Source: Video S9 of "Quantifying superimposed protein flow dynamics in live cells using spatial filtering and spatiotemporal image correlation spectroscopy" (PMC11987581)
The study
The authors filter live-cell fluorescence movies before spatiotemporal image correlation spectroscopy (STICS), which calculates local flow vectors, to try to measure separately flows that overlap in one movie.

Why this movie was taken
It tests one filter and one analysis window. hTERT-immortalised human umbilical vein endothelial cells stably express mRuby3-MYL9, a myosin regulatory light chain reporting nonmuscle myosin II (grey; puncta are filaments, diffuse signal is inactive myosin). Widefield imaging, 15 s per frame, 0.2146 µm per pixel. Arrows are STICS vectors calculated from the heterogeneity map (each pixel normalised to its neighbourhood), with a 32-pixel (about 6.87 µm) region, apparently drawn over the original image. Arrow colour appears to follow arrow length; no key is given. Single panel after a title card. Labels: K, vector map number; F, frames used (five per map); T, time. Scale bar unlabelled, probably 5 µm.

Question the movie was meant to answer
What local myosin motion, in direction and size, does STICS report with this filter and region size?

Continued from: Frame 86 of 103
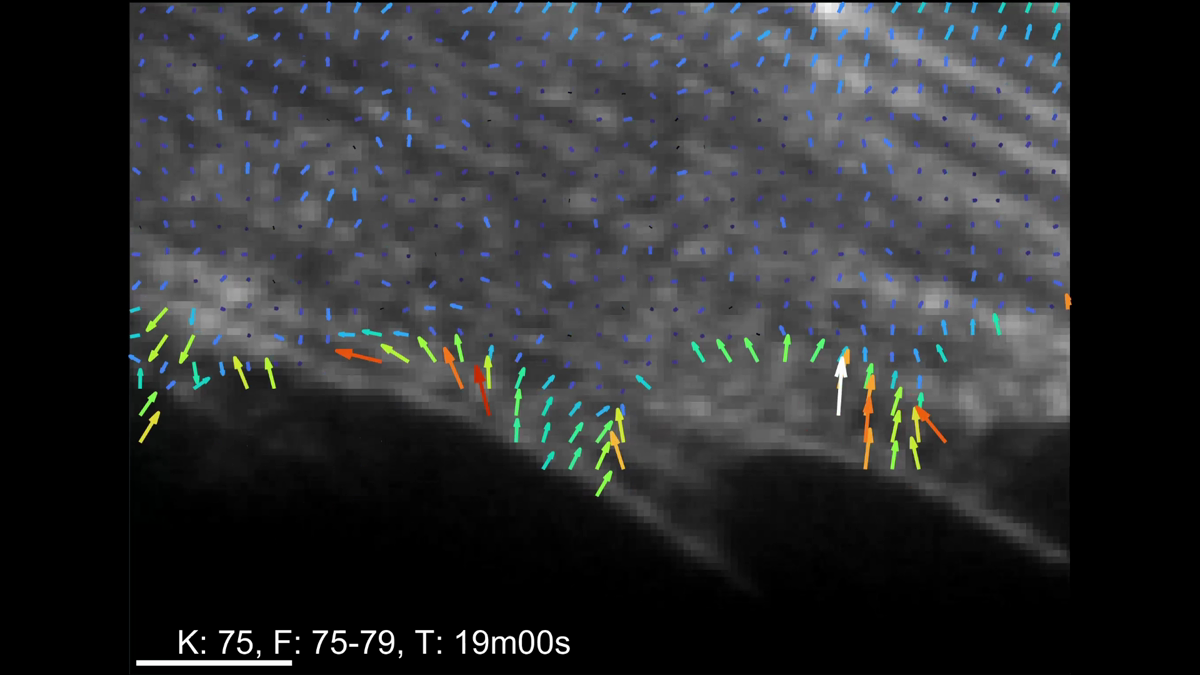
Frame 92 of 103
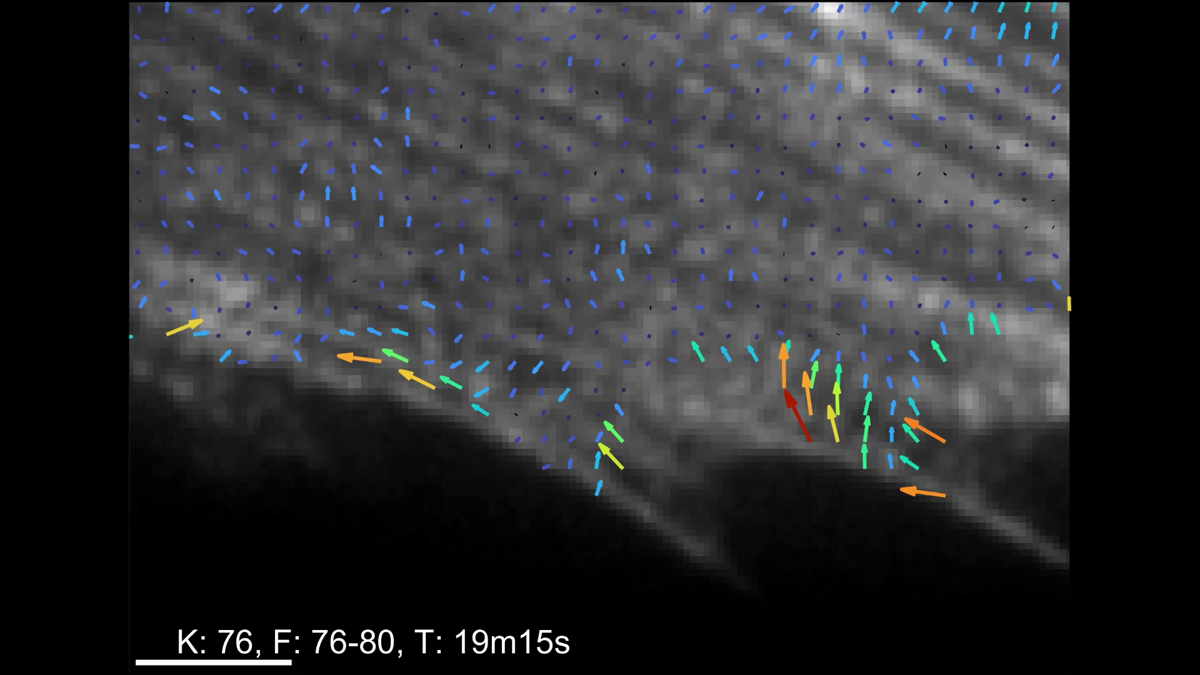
Cortical myosin is flowing along the cell edge. Beside the former outward patch, vectors that had begun turning along the edge keep that direction, and shorter neighbours toward the middle group join them. The myosin texture supports this: since 17 min it has slid about 0.8 µm along the margin, from the tapered strand toward the myosin-rich margin, while the bundles moved hardly at all in that direction. Stronger contraction at the myosin-rich margin could draw it, or cortex could be feeding the lamella spreading there; the movie shows neither cause. STICS had mostly missed this flow, probably because motion parallel to a smooth edge is poorly constrained.

The middle group's inward vectors collapse, leaving a few at the strand's base. Their repeated loss and return is not matched by the texture, so it reflects the fit. The far group still points mostly inward, and its very long vector has gone, as expected of a poor fit. The opposing vectors at the myosin-rich margin have mostly vanished too, although the faint fringe beyond it remains and is now more than twice as bright as at 17 min.

The bundles are nearly still nearer the margin and move inward mainly deeper in, consistent with the slowing.

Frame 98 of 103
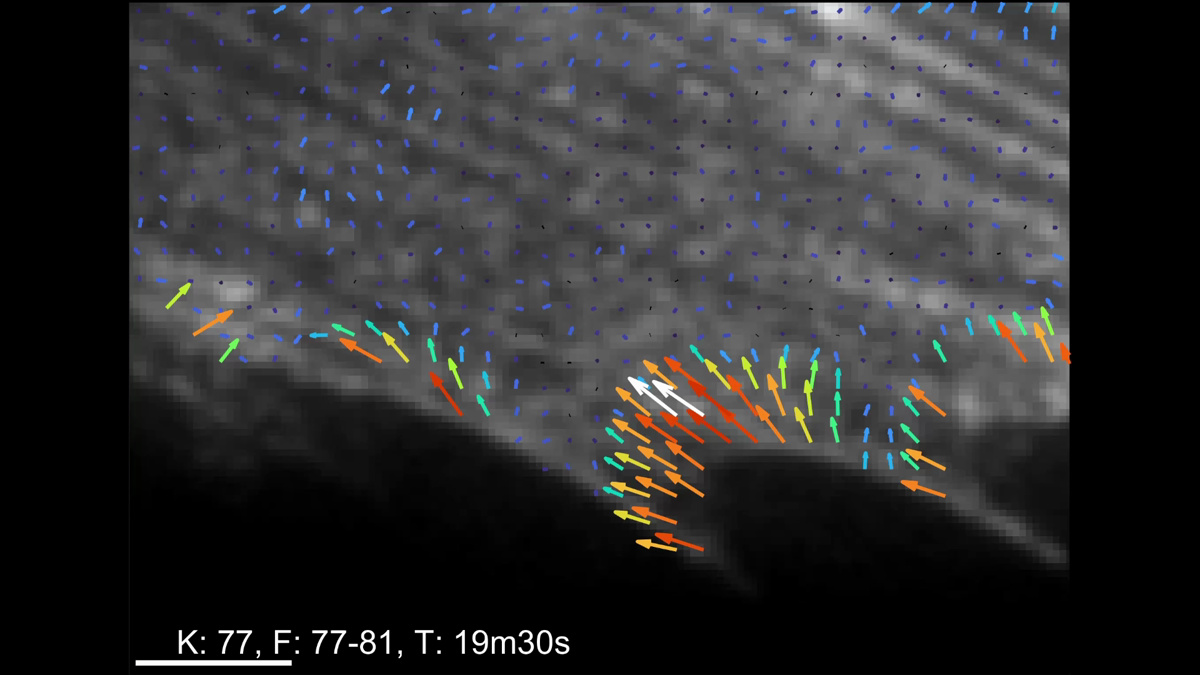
The concave margin between the tapered strand and the far inward group is reported as pulled back toward the cell body. The middle group's vectors return as a broad, coherent sweep that joins the far group, pointing inward along this margin and mostly back along the strand. Contraction of the cortex spanning strand and margin could drive this, with the strand acting as a retraction fibre. The direction is partly real: within this map's minute the myosin there still slides back from the strand along the edge, at roughly 0.2 to 0.3 µm per minute. The size is not: the texture moves more slowly than around 18 min, when vectors were shorter. The sweep is about one analysis region wide, so one boundary feature could supply most of the long vectors. The concave outline has receded about 0.4 µm since 17 min, no more than the whole field has shifted.

Beside the former outward patch, motion along the edge persists and more inward vectors join it.

The bundles are now nearly still even deeper in, and so is the central cytoplasm. Edge myosin that keeps sliding past a still interior cannot be drift of the whole field, so the cortex probably moves separately from the bundles. The faint fringe beyond the myosin-rich margin is brighter again, about 2.5 times its 17 min level, and holds distinct puncta, strengthening the case for a lamella.

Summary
Nonmuscle myosin II filaments pull on actin, so their collective motion shows how an endothelial cell moves its contractile network. From 17 min to about 19 min, myosin across the whole field shifted inward by about 0.35 to 0.5 µm, the central cytoplasm as much as the parallel bundles, then nearly stopped. Vectors over the bundles followed this, strongest from 17 min 30 s to 18 min and almost gone by 19 min 30 s. Because bundles and centre moved together, contraction cannot be separated from bodily movement of the cell or stage drift.

Two movements were local. Myosin at the margin slid along the edge, from the tapered strand toward the myosin-rich margin, by about 0.8 µm, and continued while the interior was still. Beyond the myosin-rich margin, a faint fringe spread roughly 1.5 to 2 µm, brightened about 2.5-fold and gained puncta, so a thin lamella was probably extending. The early outward patch was not protrusion: its myosin moved inward and along the edge.

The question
Partly answered. STICS reports the direction and time course of the bundle motion well (frames 50, 68 and 98). It reports too little in the centre, where the texture moves as far; the companion map with the same filter and a smaller, 16-pixel region shows inward vectors there too. Edge vectors are doubtful: they came, went and reversed where the myosin moved steadily, and were longest at 19 min 30 s when it had slowed. Frame 80 alone placed vectors over most of the spreading fringe. Lengths give only relative speed, without a key. With one filter and region size, the movie cannot show whether overlapping flows were separated.

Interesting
1. Edge myosin keeps sliding along the margin at roughly 0.2 to 0.3 µm per minute after the bundles stop. Drift cannot make one part of a field slide past another, so cortex and bundles may be regulated separately. Confidence is moderate for the difference in motion and low for its cause. Fixed beads, kymographs along the edge and ROCK inhibition could test this.

2. The faint fringe could be a thin lamella that recruits myosin as it spreads, perhaps fed by cortex flowing toward it. Out-of-focus light or a neighbouring cell are alternatives, though distinct puncta make blur alone less likely. Confidence is moderate for growth and low for the link. A membrane marker with F-actin, imaged by TIRF, would distinguish them.

3. Inward vectors recur around the tapered strand's base, although the strand is displaced little more than the cell as a whole. It may be a retraction fibre held by an adhesion while nearby cortex slides away. Confidence is low. Paxillin imaging and laser cutting would test for adhesion and recoil; masking the cell edge before STICS would test the vectors.

